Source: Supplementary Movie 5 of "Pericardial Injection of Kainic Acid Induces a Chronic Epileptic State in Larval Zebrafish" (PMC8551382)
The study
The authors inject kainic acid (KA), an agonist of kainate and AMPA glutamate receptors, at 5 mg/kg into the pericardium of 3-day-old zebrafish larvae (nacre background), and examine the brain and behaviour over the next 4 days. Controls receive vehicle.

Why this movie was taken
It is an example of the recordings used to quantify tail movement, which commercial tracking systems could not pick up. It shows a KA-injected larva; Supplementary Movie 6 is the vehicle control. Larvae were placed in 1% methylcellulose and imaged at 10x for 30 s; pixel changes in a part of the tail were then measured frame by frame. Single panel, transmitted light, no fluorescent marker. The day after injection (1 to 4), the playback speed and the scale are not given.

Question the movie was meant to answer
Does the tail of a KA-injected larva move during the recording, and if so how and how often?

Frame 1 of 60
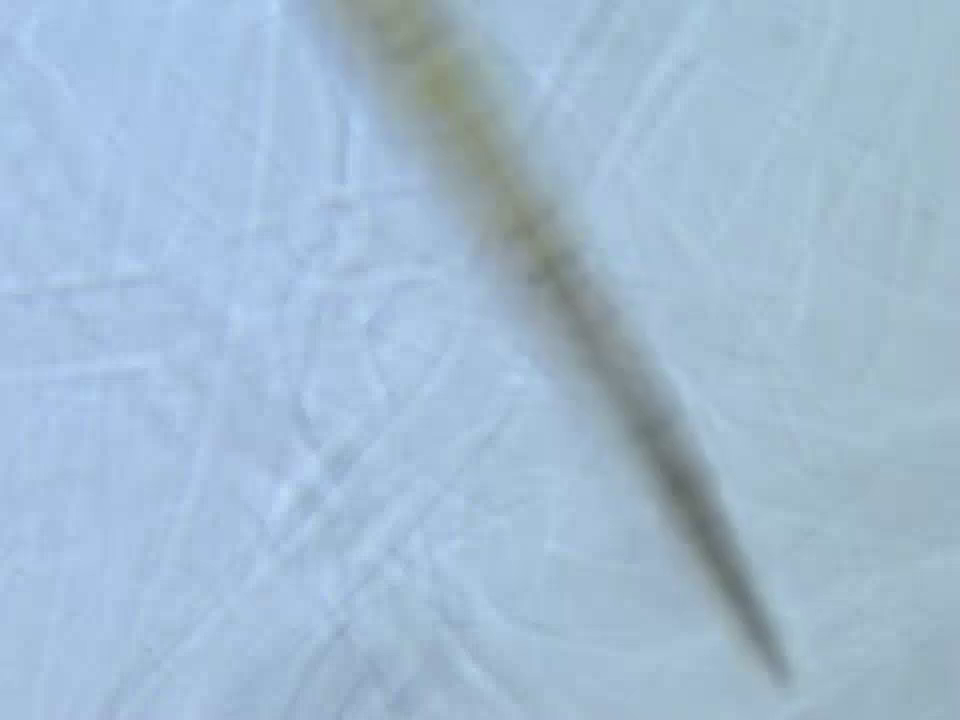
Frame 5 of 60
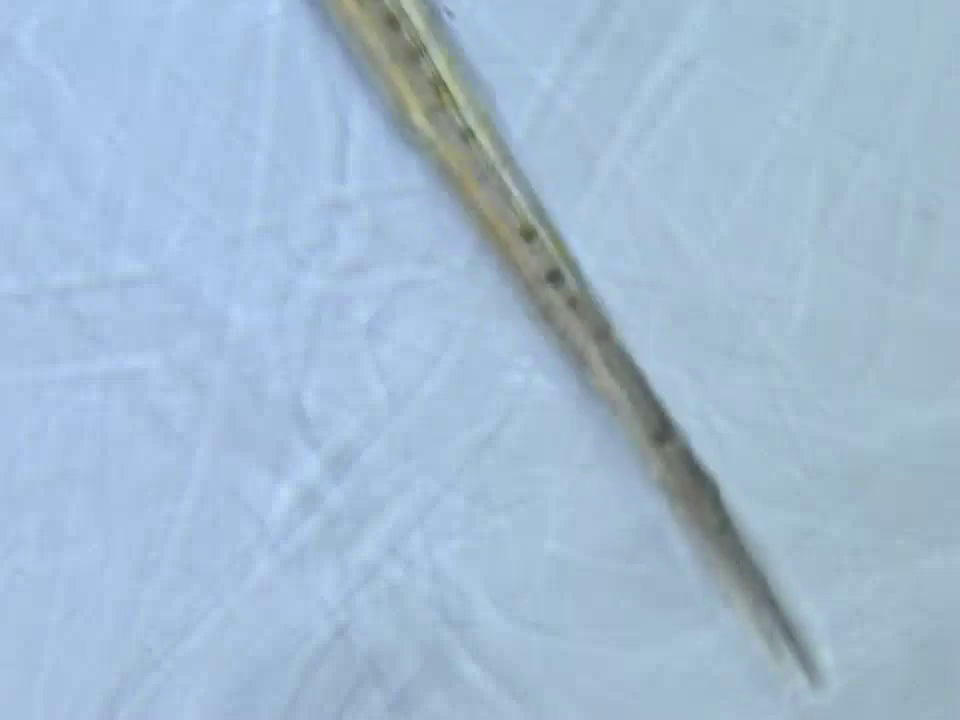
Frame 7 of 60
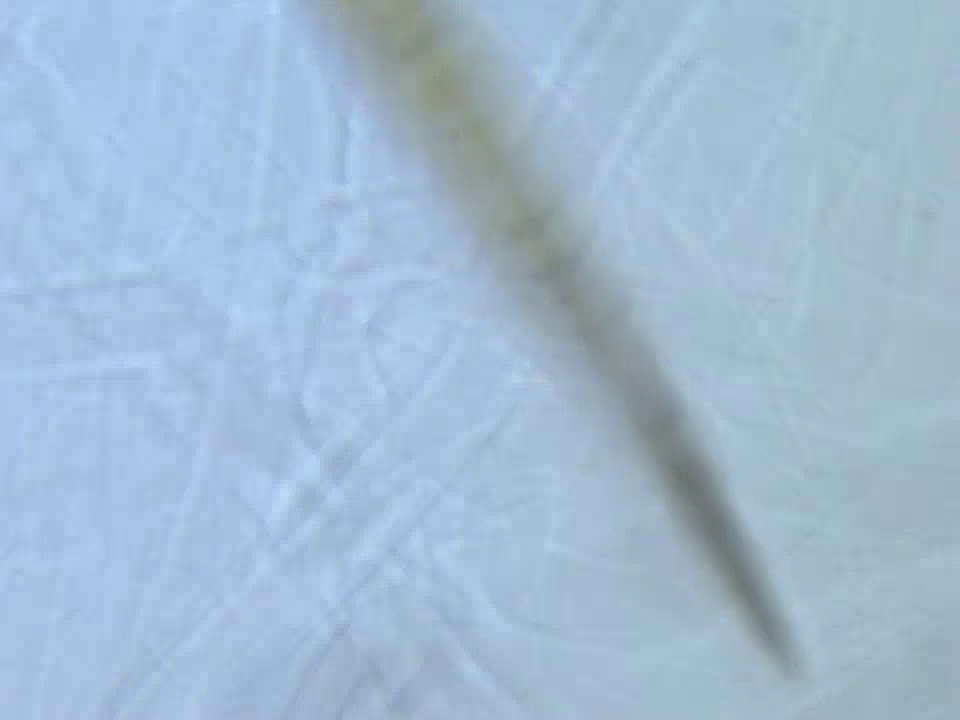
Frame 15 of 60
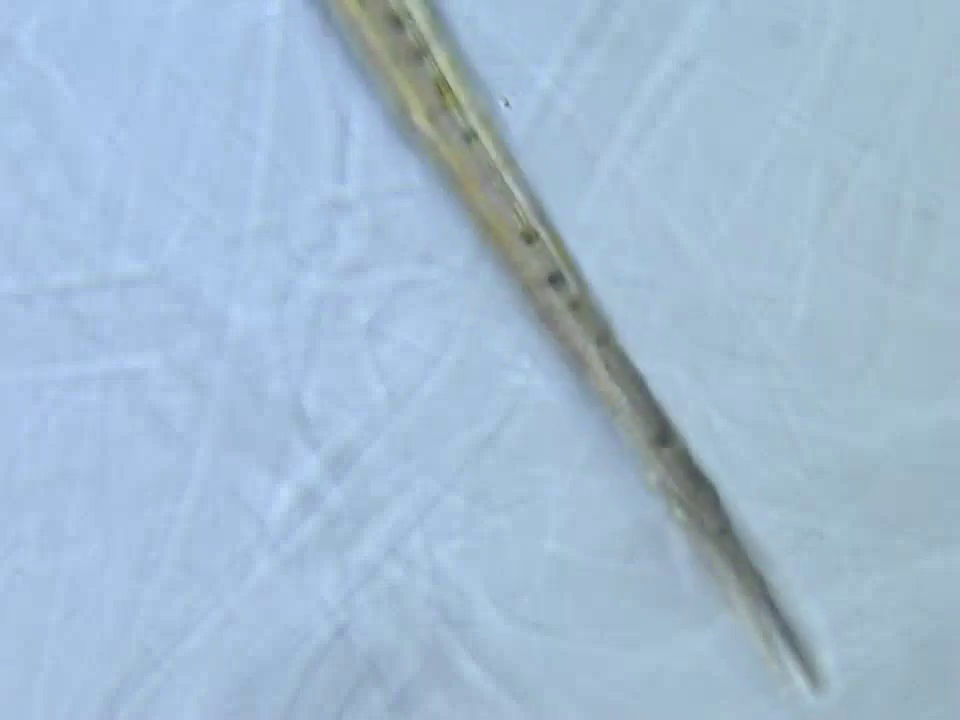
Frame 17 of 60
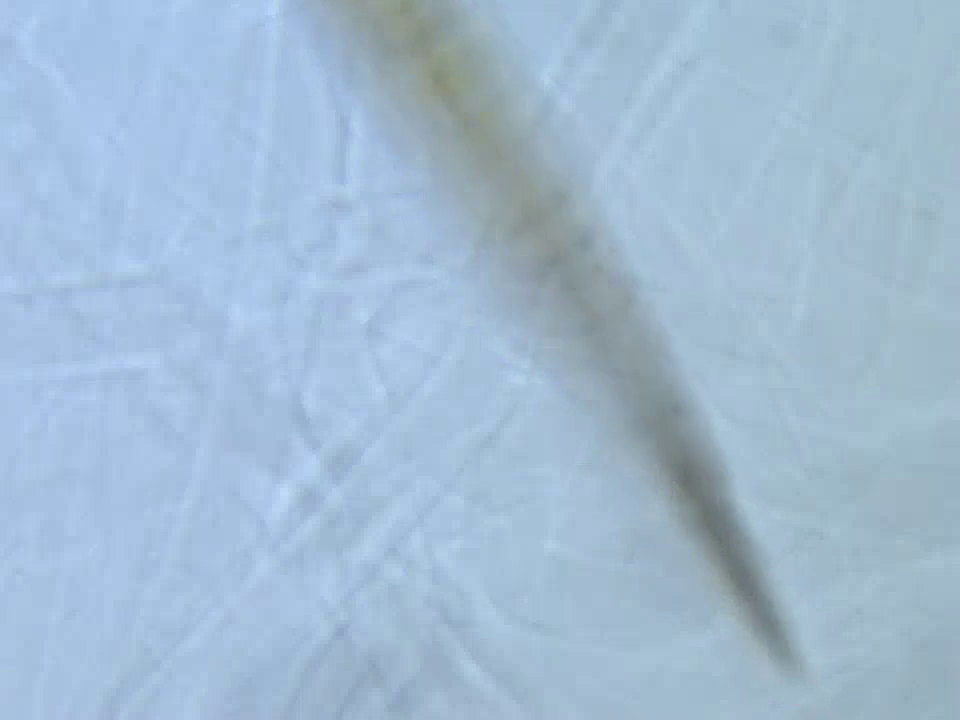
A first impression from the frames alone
Reversed sweep gradient: the trunk shakes widely while the distal tail acts almost as a pivot. Seen: in each strong burst the trunk end is smeared to well over its resting width, while the distal third stays dark, narrow and pointed. A tip sweeping widely would be thinned to a faint fan, so its small sweep is not just hidden by the exposure. Known: in ordinary larval swimming, lateral amplitude grows toward the tail tip. Inference: the drive may be concentrated in the head or anterior trunk, as in side-to-side shaking of a stiff body; or both sides may contract together and stiffen the tail; or the gel or dish may hold the tip. Roll or heave of the trunk could add to the smear. If neural, the burst would be a different motor pattern and not simply more swimming.

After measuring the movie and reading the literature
Tail base shakes widely, tail tip barely moves
In one kainic-acid-injected zebrafish larva held in thick medium, all 30 strong shaking frames swept the upper and middle visible tail from side to side more than twice, and typically almost four times, as widely as the last quarter; whether the drug or the medium causes this is untested.

What is missing comes first. This is one larva, the vehicle larva in the same medium lies still, and there is no side view, head view or fast recording. The observation can be tested here; its cause cannot.

When a zebrafish larva swims, side-to-side movement normally grows toward the tail tip (established knowledge). In this kainic-acid-injected larva it does the reverse. I straightened each frame along the tail and asked how much sideways blur turns a resting profile into the burst profile. In 30 of 30 burst frames the tip swept less than mid-tail (28 in a check, two). In the 28, the upper and middle visible tail had a sweep sd of 24-34 px and the last quarter about 7 px, a median ratio of 3.7. Other rest frames gave the same gradient. Known synthetic gradients came back in the right direction, but up to about 1.5-fold too large, and tip values lie near the 2-5 px floor of sharp frames. The ratio is therefore approximate.

The obvious artefacts do not explain it. Pigment bands along the axis survive and move with the fish in 7 of 7 bursts tested, unlike plain defocus. Distal absorption is 93% conserved, so only a fan of up to about 7% could be hidden. The tip wanders over 47 px between sharp frames, so it is not rigidly pinned. One correction: the sweep is level over the upper half and then falls, so this is not a stiff rod pivoting at its tip. The scale is not given, and much of what was called trunk may be tail.

I favour swimming or struggling bursts in which the passive, muscle-free tail end (PMC8921517) is held back by viscous drag (about 55%, inferred). A KA larva in water moves most at the tail (Video 2), but animal and restraint differ too. Against drag, published escapes up to 15 mPa.s kept their bend amplitude. A KA-specific motor pattern remains possible (about 20%). The tail is also drawn headward in bursts, which fits bilateral contraction, bending or thrust equally.

The paper plots only pixel change in an unspecified part of the tail (Figs 4B, 6A). I found no printed report of the gradient in a limited open-access search. Because the sweep varies severalfold along the tail, the activity score may depend on where the region is placed (inference). Evoked vehicle swims in the same methylcellulose, filmed fast and whole-body, would decide: the same envelope there would make this ordinary mechanics.

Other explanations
1. Abnormal KA motor pattern: rostral drive, struggle-like wave or standing C-bend. About 20%. For: KA larvae have epileptiform discharges and convulsion-like twitching; losing S-shaped coordination gives C-bends and more head yaw (PMC8921517). Against: a KA larva in water looks tip-led. Three drugs lowered brain discharges (two significantly; tiagabine P = 0.05) but none lowered tail twitching (Fig. 6), so twitching need not follow the recorded discharges.
2. Bilateral contraction stiffening the tail, as in bandoneon (PMC4925712). About 7%. For: headward shift in bursts. Against: that alone gives shortening, not a wide sweep; bending, thrust or head movement also fit.
3. Stiff whole-body shake pivoting at the tip. About 5%. Against: level-then-falling sweep, not a straight decline.
4. Tip held by gel or dish. About 8%. Against: 47 px wander between sharp frames. A soft hold during fast motion remains possible.
5. Heave, roll or defocus as main cause. About 5%. Against: axial bands survive. Some roll may add width; the pigment row is off-centre.

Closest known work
Nearest opened: PMC8921517 (in part): larval swim form; S-shaped coordination limits head yaw, MCoD ablation gives C-bends, far caudal tail is passive. Same: body-form view of larval swimming. Differs: no KA; no reversed amplitude gradient in the passages read.
PMC11930232 (in part): larval escapes at 0.83-15 mPa.s; slower beats, less rotation, bend amplitude unchanged. Differs: electrically evoked; no tip-node envelope in the passages read.
PMC12141442 (in part): posture in PTZ and genetic seizures. Differs: free swimming, no reversed gradient in the passages read.
PMC4925712 (in part): bandoneon bilateral contraction. Differs: shortening.
PMC10184767 (not opened; abstract): cites lamprey modelling in which viscosity limits tail amplitude.
Left as new: only the measured mid-wide, tip-narrow sweep in one KA larva in methylcellulose; its cause is not shown.

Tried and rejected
Second-moment widths were unreliable: baseline errors drove the variance to zero or inflated it. Two-dimensional blur fits showed the same sideways gradient but unstable axial values (axial blur 5-13 px at several positions, shifts at the limits), so they do not serve as a defocus test. The axial-contrast test in a check could have been driven by static background; replaced by a check. Video 2 width measurements were discarded; they do not rise toward the tip, and shadows inflate the head end, so they give no support. Bilateral shortening cannot be separated from bending or displacement. Eight further literature searches found no tip-node envelope; the search covers only open-access titles and abstracts.

